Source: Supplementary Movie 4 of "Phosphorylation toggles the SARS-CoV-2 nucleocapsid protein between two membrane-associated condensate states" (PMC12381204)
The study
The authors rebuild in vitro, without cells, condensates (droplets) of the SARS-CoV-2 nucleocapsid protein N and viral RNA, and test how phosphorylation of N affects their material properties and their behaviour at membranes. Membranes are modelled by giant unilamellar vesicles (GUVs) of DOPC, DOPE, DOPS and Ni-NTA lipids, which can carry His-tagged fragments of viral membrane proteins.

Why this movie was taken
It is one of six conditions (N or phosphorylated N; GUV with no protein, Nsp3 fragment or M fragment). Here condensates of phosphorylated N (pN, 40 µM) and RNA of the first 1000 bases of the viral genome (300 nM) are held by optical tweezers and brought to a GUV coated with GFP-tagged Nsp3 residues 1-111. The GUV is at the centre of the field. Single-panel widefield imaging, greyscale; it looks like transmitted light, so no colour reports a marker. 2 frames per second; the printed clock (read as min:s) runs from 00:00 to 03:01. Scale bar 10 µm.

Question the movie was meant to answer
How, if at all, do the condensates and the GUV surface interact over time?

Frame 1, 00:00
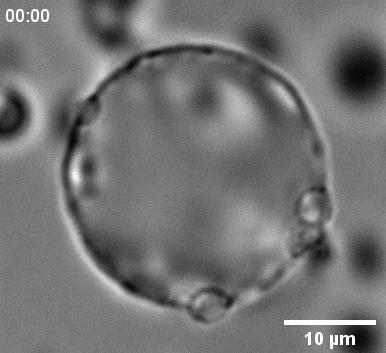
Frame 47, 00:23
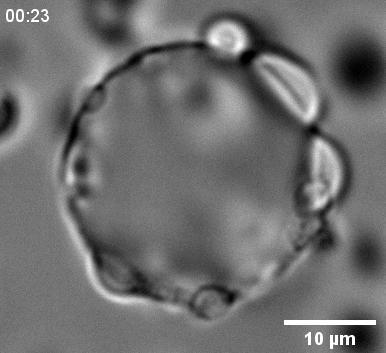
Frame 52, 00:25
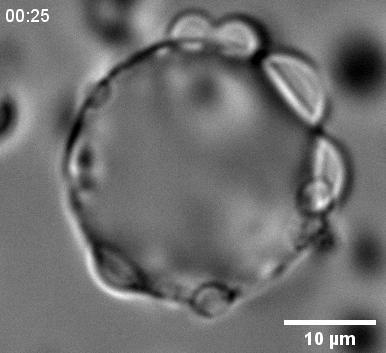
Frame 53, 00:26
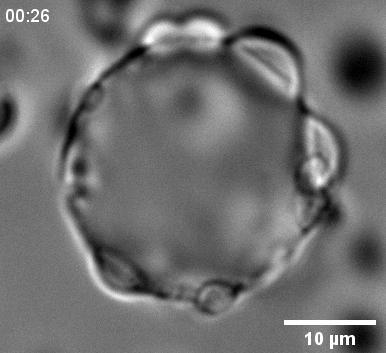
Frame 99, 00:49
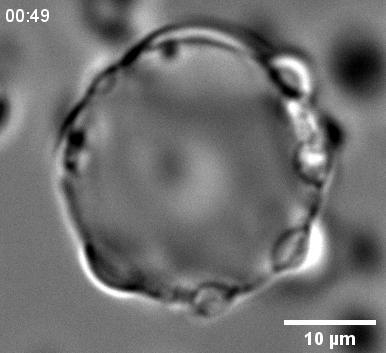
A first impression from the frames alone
A body carried across the vesicle face to the rim suggests that the vesicle rolls or its membrane flows. Seen: a dark spot with a paler halo starts in the upper half of the projected lumen. It shifts clearly between 00:26 and 00:31, when the caps slide and merge, passes near the centre around 00:50, and reaches the opposite flank by about 02:09. From then it looks like a ringed body beside the rim. I estimate the projected path at over half the vesicle diameter, while free condensates stay put apart from brief field shifts. Inference: it may be a surface-attached droplet or vesicle moved over the pole by rolling about an axis in the focal plane, or by bilayer flow driven by one-sided wetting and tweezers pulls. This would recast the 'inward bud' at that flank in my earlier note as this same body arriving, and would mean some lenses could enter or leave focus by rotation and not by spreading. A body free in the lumen is the main alternative.

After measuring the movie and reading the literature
A body crosses a vesicle that is not rolling
In one vesicle, a small body crosses the upper half while a granule on the rim slides away from a fixed one, so the vesicle is not rolling as a rigid ball; whether its fluid skin flows, and what drives this, is untested.

A small dark body with a paler halo begins over the upper part of this vesicle and ends beside the lower left rim. I followed it for most of the movie: 18-19 um, or 0.64 diameter, passing near the centre at frames 91-101. It is the ringed body seen at that flank later. Focus changes place it in the upper half: it fades when focus moves towards the settled droplets and sharpens when focus moves away.

Limits come first. This is one body in one vesicle. There is no z-stack or membrane marker, so attachment and flow are untested. A test of the cause was negative: after 14 abrupt image changes the body moved no more than at shifted times (p=0.08, and 0.49 without the merger at frame 52). A first version gave p=0.004 but did not hold with smoothed positions. The body's signed steps do not follow those of the rim granule; an unsigned correlation (0.51) is weak, as shared jitter gives even the still landmark a signal.

What holds is that the vesicle does not roll rigidly. By frame 131 the granule on the left rim has moved 48 px up while a small vesicle at the bottom stayed. Their separation grew from 185 to 223 px, and all three landmark pairs changed. Under a spherical model no rotation gives the body's path without shifting some rim direction by about 36 degrees. Whole-rim rotation is under 10 degrees; the same measurement finds about 205 degrees in Movie 5, where a vesicle plainly spins. In Movie 3 a body moves about 30 degrees while a rim granule stays. Thus rolling appears in 1 of 5 other movies and a likely non-rigid case in 1 of 5; three could not be tested.

The best reading, about even odds, is a body attached to a fluid bilayer that flows unevenly. It jitters too little at first for a free sphere of its size. Against this, granule and bump approach each other by 20 px, so the flank does not move as one sheet; separate sliding, or a body within the lumen, remain serious rivals.

The source paper reports wetting and not this motion in the passages, Fig. 2 and Supplementary Fig. 4 that I saw, nor in the supplement passages searched. The nearest paper opened, PMC13256346, models condensate wetting and migration on a fixed membrane and leaves hydrodynamics for later. New here is only this record of non-rigid motion. Membrane beads, lumen beads and a z-stack with the trap off would decide it.

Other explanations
Body free or inside the lumen, moved by lumen flow, about 20%. For: Movie 5 has a clear inner vesicle; dark above focus suits a low-index body; no coupling to rim steps. Against: low jitter in frames 1-18, while Movie 5's larger inner vesicle moves about 0.39 um rms per 1 s, though that value includes whole-vesicle jitter and the D limit is higher in other windows (up to 0.05).
Granule and body each sliding on an otherwise still membrane, about 22%. For: granule closes on the bump (79 to 59 px), granule moves twice the bump's angle. Against: bump, granule and body all leave their places in the same period.
Rigid rolling, about 3%. For: it does happen under handling in Movie 5. Against: chords and fixed bottom landmark.
Artefact of focus, stage shift or lost identity, about 5%. Focus steps at 52-53, 133-136 and 265-271 and a stage shift at 265-271 are real; most of the path lies between them. Rim-fit centre shifts as caps grow (y 177 to 158), so chords were used.
Side claims of the first reader: the late ringed body at that flank being the same body is supported (continuous track). Lenses changing focus by rolling is not supported: the bright-to-dark inversion at 133-134 is a focus change.

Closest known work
Nearest opened: PMC13256346 (passages read), theory of condensates wetting membranes with mobile tethers. Same: condensates bound through diffusing anchored molecules, like Nsp3 on Ni-NTA lipids, and droplet migration along membranes. Differs: fixed membrane, migration on tapering tubules, overdamped diffusive model; the authors name hydrodynamic coupling as an extension. No body carried over a vesicle.
PMC12381204 (opened, passages): same movie, wetting only.
Not opened, openings only: PMC11187966 (condensate engulfment by giant vesicles), PMC9965763 (review of vesicle remodelling by droplets), PMC8517973 (vesicles tethered to a bilayer moved by shear flow), PMC9813155 (trapped particles pushed into GUVs).
From memory, untested: shear-driven flow on giant vesicles. Searches did not return it.
Left as new: only the record of non-rigid landmark motion on one pN + Nsp3 vesicle; cause open.

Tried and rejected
In-plane rotation: under 10 deg here, 205 deg in Movie 5. Rigid 3D rotation: 60,000 random rotations. Event coupling: p=0.004 with raw positions, not kept after smoothing and without frame 52; vesicle centre gave p about 0.06 at 3-9 frames and free droplet p 0.10-0.19, so the null is not clean. Signed step correlation with granule and bump: none; with the fixed bottom landmark above null (0.26-0.36), i.e. common jitter. Sector rim flow: right -25..25 rho 0.46, left 0.25, but implausible -51 deg at top and shared circle-fit jitter. My earlier statement that granule and bump keep constant spacing was too generous and is withdrawn (79 to 59 px). Irregular body and right ring: tracking failed. Free-droplet jitter control: centroid did not converge. Movie 5 inner-vesicle tracker lost it during spinning.

